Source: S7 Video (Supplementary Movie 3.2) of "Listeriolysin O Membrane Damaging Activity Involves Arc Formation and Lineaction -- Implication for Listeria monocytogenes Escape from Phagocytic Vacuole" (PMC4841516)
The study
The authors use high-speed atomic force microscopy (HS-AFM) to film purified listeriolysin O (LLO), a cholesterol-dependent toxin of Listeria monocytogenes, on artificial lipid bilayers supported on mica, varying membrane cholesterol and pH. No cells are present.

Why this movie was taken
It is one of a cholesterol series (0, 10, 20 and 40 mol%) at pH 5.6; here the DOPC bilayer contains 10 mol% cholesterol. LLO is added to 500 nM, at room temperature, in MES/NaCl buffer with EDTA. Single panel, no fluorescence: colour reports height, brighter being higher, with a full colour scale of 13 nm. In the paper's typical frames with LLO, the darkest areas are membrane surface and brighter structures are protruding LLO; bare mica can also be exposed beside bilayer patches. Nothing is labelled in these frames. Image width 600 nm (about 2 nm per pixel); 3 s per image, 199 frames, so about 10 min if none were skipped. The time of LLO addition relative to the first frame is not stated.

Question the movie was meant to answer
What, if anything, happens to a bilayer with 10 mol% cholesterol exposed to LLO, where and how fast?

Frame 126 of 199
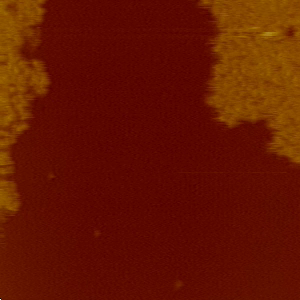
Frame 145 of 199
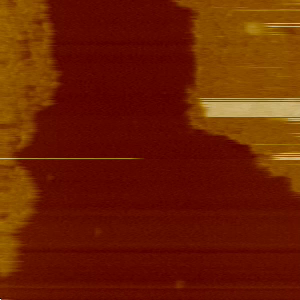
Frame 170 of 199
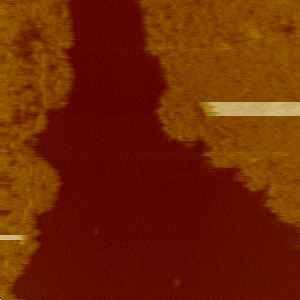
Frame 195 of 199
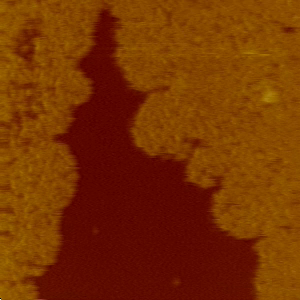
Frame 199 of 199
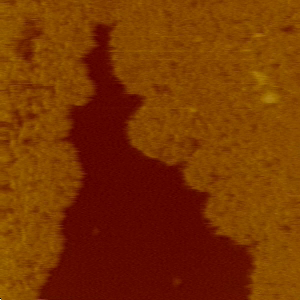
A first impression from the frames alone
Enclosed pockets stop filling although outer rims keep advancing. In the frames, the left notch is surrounded by layer and stays an irregular hollow a few tens of nm across to the end, at most filling slightly, while outer rims advance about 0.5-0.8 nm/s. At that speed, facing walls would close such a pocket in well under two minutes. The right depression also persists for minutes, whereas the open cleft closed within about 12 s (frames 46-51). Inference: growth may need contact with the large fluid membrane, for example as a supply of cholesterol or as a place to push lipid. An isolated pocket could run out of cholesterol, be jammed with lipid, or already be empty. LLO in solution should reach both kinds of rim, so simple edge addition does not explain the difference.

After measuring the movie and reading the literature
A sealed-in hollow persists, but partly filled
As a toxin layer spreads from the edges of an artificial membrane, one sealed-in hollow stays visible for minutes, but its floor rose above the level of untouched membrane as it closed, so it does not show that sealed-in membrane escapes attack.

On a 10% cholesterol bilayer, LLO spreads inward from the borders as a bright layer while the smooth membrane shrinks. The first reader saw hollows that did not fill and proposed that conversion needs contact with the large fluid membrane. No test of that cause is possible here: height does not tell lipid from protein, and the case rests on one sealed notch in one movie.

That one hollow is real. After drift correction its topography is largely static over frames 150-196, and its total area hardly changes against the scatter while nearby rims advance at 0.6 and 1.0 nm/s. It is not perfectly frozen: its largest connected deep part falls from 1092 to 612 nm2 between frames 150 and 194, with a peak of 1852 in between.

What lies at the bottom matters most. On a scale where membrane is zero and the layer one, the core floor steps from about 0.14 to 0.33 as the notch seals, between frames 130 and 136, and then stays near 0.3. Membrane-level area in the notch falls from 1828 to 28 nm2. Open gaps and clefts of 24-40 nm width read -0.05 to 0.12, the hollow 0.24-0.27. Tip blur is large, some values in the hollow fall to 0.14-0.21, and the controls are elongated gaps rather than pits, so the exact floor is uncertain.

The second example fails: the right depression starts shallow and deepens. Thus 0 of 2 hollows is a membrane-level pocket that stopped filling.

My reading, inferred, is a low-coverage scar where lobes met in a mostly immobile protein layer. The left band is rough throughout, and grainy intermediate material is seen before closure. In the cholesterol-free movie LLO coats mica slightly above the bilayer, so sparse LLO on bared mica could give such a floor; the height scale is unreliable.

Other movies do not decide it. One island at pH 7.6 persists. At 20% cholesterol the remnant seen wholly in view loses half its area and then almost levels: the loss speaks against protection by enclosure, the levelling for it.

The source paper, the nearest I opened, shows uncommented pits in Fig 3a and reports LLO assemblies and edges that stop evolving. What remains new is small: the floor step and persistence of one hollow. Labelled lipid and cholesterol would settle what it contains.

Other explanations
1) Trapped bilayer remnant that resists LLO (cholesterol used up, or no outlet for lipid), about 0.2. For: persistence; in S10 one island keeps about 13,000-19,000 nm2 over frames 48-100 while the border recedes (threshold tied to a drifting background). In S8 the remnants are almost level from frame 238 to 257 (about 30,400 to 28,700 and 20,400 to 19,100 nm2), which also favours this rival. Against: the hollow floor lies above the membrane; in S8 the upper remnant, the one seen wholly in view, first shrinks from about 40,700 (frame 200) to 20,400 nm2 (frame 238). The lower one touches the image edge, so its enclosure is not shown.
2) Tip-limited view of a hollow at true membrane level, about 0.15. For: rim blur 16-22 nm, area varies with imaging state, lowest values 0.14-0.21. Against: open features of equal width read -0.05 to 0.12, although these are elongated gaps in other frames, not closed pits.
3) Drift, repeated frames or display scaling, under 0.05. Drift was tracked on particles, no adjacent frames are identical, and membrane and layer levels are steady.
The right depression deepens, so it supports no version of 'stopped filling'.

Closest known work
Nearest paper opened: PMC4841516 (the source). Same: this movie, border disruption, pits visible in Fig 3a, and LLO assemblies or edges that stop evolving. Left as new: only the measured floor step and persistence of one hollow. PMC5064453 (opened, keyword passages): Cyt2Aa2 toxin aggregates and holes in cholesterol-containing supported bilayers, AFM after 1 h incubation; no filmed sealed pocket. Seen as search abstracts only, not opened: PMC12735085 (Pep-1 erodes bilayer patch boundaries), PMC10086847 (perfringolysin O assembly), PMC5381700 (LLO pore plasticity). None of the abstracts describes enclosed pockets escaping conversion.

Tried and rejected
Drift, duplicate frames and layer sliding (zero-shift correlations stay high at both hollows; the right depression patch drops to 0.1-0.2 only in pairs with the streaked frames 160-170, and the left patch in frames 130-136 as the notch closes). A Gaussian blur model predicts a floor of 0-0.12 for sigma up to 3 px, but the measured rim blur is about 3-4 px, so that model was dropped for the width-matched control. The left rim speed for frames 110-145 (0.13 nm/s) is invalid because the search started at the rim position, and is not used. Absolute heights are not trusted. S8 areas rest on a roughness threshold and S10 areas on a brightness threshold, so both are rough. My first draft called the two S8 remnants enclosed, gave the S6 coat as about 0.4 nm above the bilayer (it is about 0.7-0.9 nm on the same nominal scale), omitted the shrinking connected area of the hollow, and labelled the finding an artefact; all four are corrected. Not run: a survey of all sealed notches in the left band.

